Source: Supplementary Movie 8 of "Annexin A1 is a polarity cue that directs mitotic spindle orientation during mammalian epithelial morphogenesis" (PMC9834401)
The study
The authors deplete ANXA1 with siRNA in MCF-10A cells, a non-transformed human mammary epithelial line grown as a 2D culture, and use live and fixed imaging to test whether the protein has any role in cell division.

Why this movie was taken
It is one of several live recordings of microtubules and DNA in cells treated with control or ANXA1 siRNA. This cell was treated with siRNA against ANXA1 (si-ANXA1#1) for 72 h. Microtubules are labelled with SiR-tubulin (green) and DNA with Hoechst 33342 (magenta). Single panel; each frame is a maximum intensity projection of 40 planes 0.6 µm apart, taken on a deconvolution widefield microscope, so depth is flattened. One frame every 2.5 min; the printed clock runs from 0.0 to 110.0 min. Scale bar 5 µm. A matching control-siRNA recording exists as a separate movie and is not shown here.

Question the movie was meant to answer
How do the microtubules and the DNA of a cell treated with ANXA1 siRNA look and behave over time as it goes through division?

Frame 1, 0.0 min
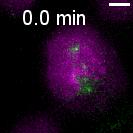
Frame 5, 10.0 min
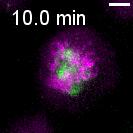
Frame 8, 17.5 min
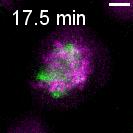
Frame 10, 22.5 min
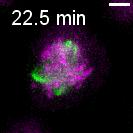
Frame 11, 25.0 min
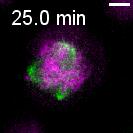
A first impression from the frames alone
Possible 2+2 microtubule-organising units before envelope breakdown, one of which drops out to leave a tripolar spindle. Seen: the broad focus resolves into two by 5 min, and these are wider apart at 7.5 min. The compact focus over the nucleus elongates at 5 min, and two foci lie near its place at 10 min, roughly along the axis of that elongation. One member of the first pair is strong at 7.5 min and only a weak patch remains at 10 min, the step in which the envelope probably breaks down. A weak patch opposite the middle pole at 17.5 min and a second maximum at the farthest pole from 22.5 min are candidate fates. Inference: there were four units, for example two split centriole pairs or four centrosomes, and one was silenced or clustered onto another pole. This would place the origin of multipolarity before mitotic arrest, so cohesion fatigue or pole fragmentation during the delay could not have caused it. Identity across 7.5-10 min is uncertain.

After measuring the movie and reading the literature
Third spindle organiser appears before nuclear envelope breaks
In one ANXA1-depleted cell that later divides three ways, a third microtubule focus is visible one or two frames before the nuclear envelope breaks down, so in this cell the extra pole did not come from the long mitotic delay; a fourth focus that "drops out" is not shown.

Normally two centrosomes move apart on the nucleus before its envelope breaks down and become the two poles. If a cell ends with three poles, the question is whether the extra one existed beforehand or came from a pole breaking during a delay. Nothing here identifies a centrosome: there is no centriole marker and depth is flattened, so that decisive test cannot be run. What follows is one cell.

In this cell (1 of 1 multipolar cells available), the lower tubulin focus is single at 2.5 min and double at 5 and 7.5 min, its members 2.9 and then 4.4 µm apart. Chromatin still fills the nuclear area at 7.5 min and collapses by 10 min. Three poles are present from 10 min and lead to a tripolar anaphase about 65 min later. The delay therefore did not start the multipolarity here, and that part of the reader's interpretation is supported. Limits: the 5 min split disappears under heavier smoothing, while the 7.5 min split survives. In 0 of 3 comparison movies does a third early focus become a pole, but they offer only 8 frames before breakdown, just one of them control, and they contain dim or extranuclear extra maxima.

The "2+2, one drops out" part is not shown. The upper focus does not measurably split before breakdown, and the proposed fourth patch is less prominent than ordinary fibre texture in a control spindle. One measurement favours four units: carrying three foci straight into three poles needs two steps of 5.5-6.1 µm, whereas 6 of 6 foci in other cells move 1.0-2.8 µm at breakdown and 0 of 32 steps reach 5.5 µm. But one step elsewhere is 4.9 µm and proximity linking hides large steps. I rate three units about 50%, four about 30%. Three late puncta, roughly one for each DNA group, fit an organiser at each pole but count no centrioles.

The paper reports about 14% multipolar spindles and appears to show this cell in Fig. 4a, but jumps from 0 to 15 min and does not discuss origin. Its gamma-tubulin images show two spots per cell, with no multipolar example. The nearest opened paper, PMC10541884, already shows premature centriole disengagement in G2 giving early multipolar spindles in untransformed cells, and MCF10A cells cluster extra centrosomes poorly. What is new is one example in an ANXA1-depleted cell; mechanism and a causal role of ANXA1 are untested.

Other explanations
1. Three units throughout, no fourth (about 50%): no pre-breakdown split of the upper focus and no reliable fourth patch. Against: needs two 5.5-6.1 µm steps, larger than 32 of 32 reference steps, without the 51-degree chromatin rotation a rigid turn would give (best -5 degrees, r 0.67); depth is flattened and chromatin changes shape at that step, so this is weak.
2. 2+2 with one unit lost (about 30%): small steps favour it; both of its extra members are unconfirmed.
3. Furrow or envelope microtubules mistaken for an organiser (within the remaining 20%): Movie 6 shows a bright furrow line at 0-2.5 min, and Fig. 4a shows this nucleus notched with a focus at the notch. Against: two compact foci move apart over two frames and a third pole follows.
4. Pole fragmentation or cohesion fatigue during the delay as the origin: rejected for this cell by timing (below 5%).
5. Prophase pericentriolar fragmentation or acentriolar aster: not excluded; a possible identity of the unit in rivals 1 and 2. Three late puncta are compatible with a centriole at each pole but are not a marker.
6. SiR-tubulin, a docetaxel-based dye, promoting asters: three other movies with the dye are bipolar, and Fig. 4e shows no multipolar class in controls (n = 33); could contribute.

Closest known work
Nearest: PMC10541884 (opened): mild replication stress causes premature centriole disengagement already in G2 in untransformed cells, with transient multipolar spindles in early mitosis. Same: origin before mitosis. Differs: centrioles shown, drug-induced, not ANXA1. Left as new: only that one ANXA1-depleted cell shows an extra tubulin focus before breakdown and stays tripolar.
PMC6687892 (opened): disengagement and multipolarity visible shortly after breakdown, not due to delay; nearly all become bipolar again, unlike this cell.
PMC5748979 (opened): MCF10A cells cluster extra centrosomes poorly even with longer mitosis; fits the persistent tripolar state.
PMC6073210 (abstract only): loss of actin-binding adducin-1 splits centrioles and gives multipolar spindles.
PMC12121739 (abstract only): Myo10 prevents extra poles made by pericentriolar fragmentation.
PMC9834401 (source, opened). Searches linked no paper on ANXA1 to extra centrosomes or centriole splitting.

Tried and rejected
Splitting of the upper focus before breakdown: not detected at any smoothing. Right-hand patch as a fourth pole: below control spindle texture. Chromatin rotation to explain large steps: not found, weak test. Step sizes as proof of 2+2: not decisive, a 4.9 µm step exists elsewhere and links are proximity-biased. Nuclear area as ploidy test: inconclusive. Telophase DNA mass fractions: masses merge. First peak script failed, rerun as a check. Marker-based centriole count and z-tracking: cannot be run on these files.

